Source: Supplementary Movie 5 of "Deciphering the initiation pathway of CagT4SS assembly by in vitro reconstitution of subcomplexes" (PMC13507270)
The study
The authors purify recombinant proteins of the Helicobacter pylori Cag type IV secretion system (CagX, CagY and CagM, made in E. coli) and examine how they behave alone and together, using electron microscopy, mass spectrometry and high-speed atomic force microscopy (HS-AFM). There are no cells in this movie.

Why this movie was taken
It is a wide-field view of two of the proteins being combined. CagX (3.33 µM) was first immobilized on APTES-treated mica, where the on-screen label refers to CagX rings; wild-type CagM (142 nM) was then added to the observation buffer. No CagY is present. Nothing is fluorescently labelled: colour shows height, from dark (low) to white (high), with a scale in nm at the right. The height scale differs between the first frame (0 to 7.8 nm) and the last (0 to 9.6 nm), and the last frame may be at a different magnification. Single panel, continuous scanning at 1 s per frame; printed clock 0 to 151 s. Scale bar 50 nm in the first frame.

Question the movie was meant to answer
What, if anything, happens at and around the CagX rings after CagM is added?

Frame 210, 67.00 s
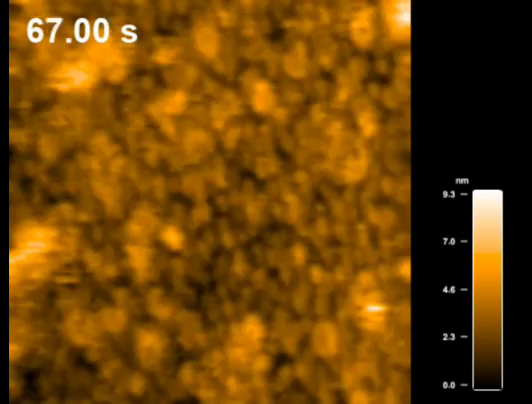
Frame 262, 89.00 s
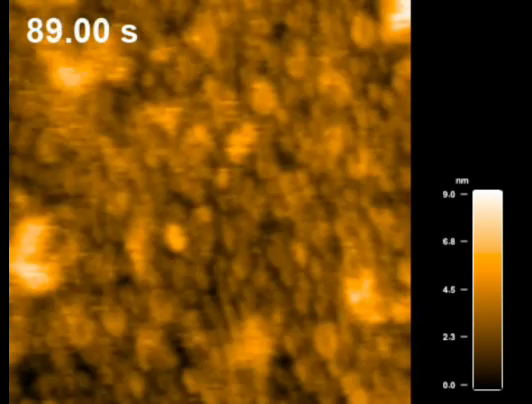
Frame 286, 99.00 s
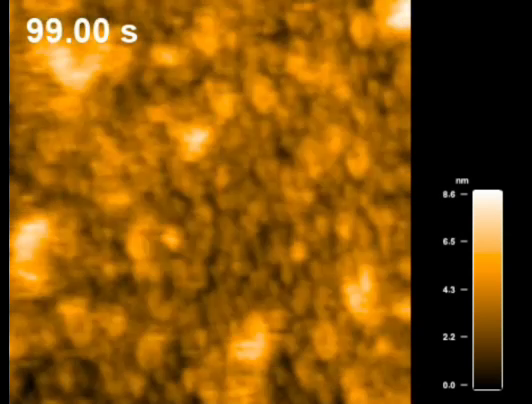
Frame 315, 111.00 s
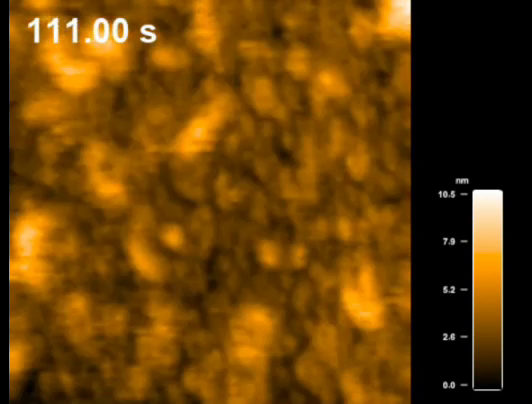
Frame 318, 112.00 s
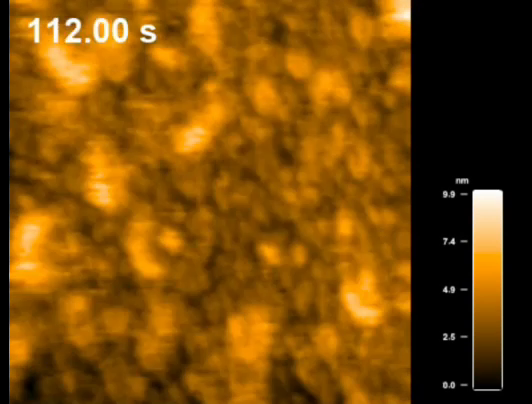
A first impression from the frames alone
Several CagX sites widen to about the same size and the best-followed one then stops growing. Seen: the bottom ring goes from about 13 to 21-24 nm wide between 60 and 80 s, then stays near 22-24 nm to 151 s. The top-middle ring broadens to about 24 nm from 115 s, and the right-hand pair member goes from 14 to about 22 nm by 140 s. A lower-left site shows a similarly broad open rim at 146-151 s. Meanwhile nearby irregular clusters keep growing and merging. Inference: sites starting at different times but reaching a similar width, with a plateau of about 70 s at one of them, would suit a limited collar of roughly 4-5 nm per side better than open-ended aggregation. That could be a saturable shell of CagM around a CagX ring. Only three or four sites support this, and tip broadening of similarly tall objects could set a common width.

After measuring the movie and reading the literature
One of twelve rings grows, then stops
After CagM is added, 1 of 12 CagX rings grows lopsidedly to roughly twice its size and then stops, but 8 of the 12 ring sites are still growing at the end and one patch with no tracked ring behaves the same way, so the movie does not show that rings fill to a common limit.

Do CagX rings fill up to a common limit after CagM is added? In this movie, no. Of twelve starting-ring sites followed, only one, the bottom ring, clearly grew and then stopped. Eight were still growing in the last 50 s, including the other three sites named in the finding. The same grow-and-stop also appeared in one of twelve random boxes away from tracked rings. A ring-specific limit is therefore not shown.

What happens at the bottom ring is real but ordinary. Colour was turned back into height with each scan's own scale. The ring stayed 14-15 nm wide for nearly a minute, gained material first on the left and below, and settled at 24-26 nm. Area kept rising past 80 s and flattened only from about 100 s, so the stop lasts 35-50 s rather than 70 s. It is not a clean plateau: with a fixed height cut the site shrinks from 678 to 534 nm2, and its lower rows narrow slightly. Tip broadening is a poor explanation, since at the same rim height the site is 14.9 nm wide early (7 scans) and 24.4 nm late (37 scans), although width and height do correlate over the whole movie.

The reported 22-24 nm is probably a compressed axis. Starting rings are about 1.3 times taller than wide, as is the background grain. Corrected, the late object is about 30 nm, near the ~33 nm CagM-CagX double ring the authors obtained by cryo-EM. Objects below it make this approximate.

Sizes do not converge. Final widths across the twelve sites run from 11 to 30 nm and late raised objects cover 81 to 1168 nm2 without a gap. Top-middle becomes a tall two-lobed mass, the pair member joins a tail, and the lower-left crescent exists only in the last scans.

Movie 6 shows piecemeal growth round one ring without a testable plateau. CagM alone forms patches and rings. The CagX-only movie is too short to serve as a control.

Untested: whether the added mass is CagM, and whether growth stopped by filling, by tip removal, or by chance. The paper already describes this accumulation, circles the bottom ring in Supplementary Fig. 4 and warns that continuous scanning perturbs it. What remains is one unplotted curve with a matching control box, which is little.

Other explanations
(1) CagM patches or self-oligomers settling on and between rings: about 35% at the bottom ring, the leading account elsewhere. For: a continuous size spread, merging, grow-and-stop in 1 of 12 boxes away from tracked rings, CagM self-assembly without CagX (Movie 4). 
(2) Tip removal balancing or exceeding arrival, as the cause of the stop: about 40%, compatible with either account of the added mass. For: late shrinkage and the paper's 0.23 s bound and 0.20 s unbound dwell times under tip perturbation. 
(3) Tip broadening: about 7% at the bottom ring, against it the height-matched test; it can contribute at top-middle, which became taller. 
(4) Fusion with small objects beneath: contributes to the vertical length; less to the width of upper rows. 
(5) Drift, rescaling, repeated frames: excluded as main cause.

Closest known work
PMC13507270 (opened, source) is nearest: same recording, same finite CagM outer ring and circled bottom ring. Left as new: only the grow-and-stop curve of one ring, which a ring-free box matches. PMC7511236 (opened at passages): native core complex ~40 nm wide with CagX:CagM 1:2; static structure. PMC11024343 (not opened, abstract at): without CagM the outer cap is disorganised but the periplasmic ring remains.

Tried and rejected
Added at the check: same growth test on 12 ring sites and 12 random boxes. It went against a ring-specific stop and lowered the probabilities; my earlier argument that the stop is local while the field fills is not enough. Boxes were kept 22 nm from tracked ring centres, so some may contain untracked objects or overlap a neighbour. Local half-maximum segmentation was unstable because neighbours merge. No clustering of final sizes seen (no formal test). Movie 6 absolute sizes not used: its ring already measures about 25 nm and horizontal width catches neighbours. Not possible here: long CagX-only control, dose series, raw height data. I read the start of the paper before finishing the other movies.

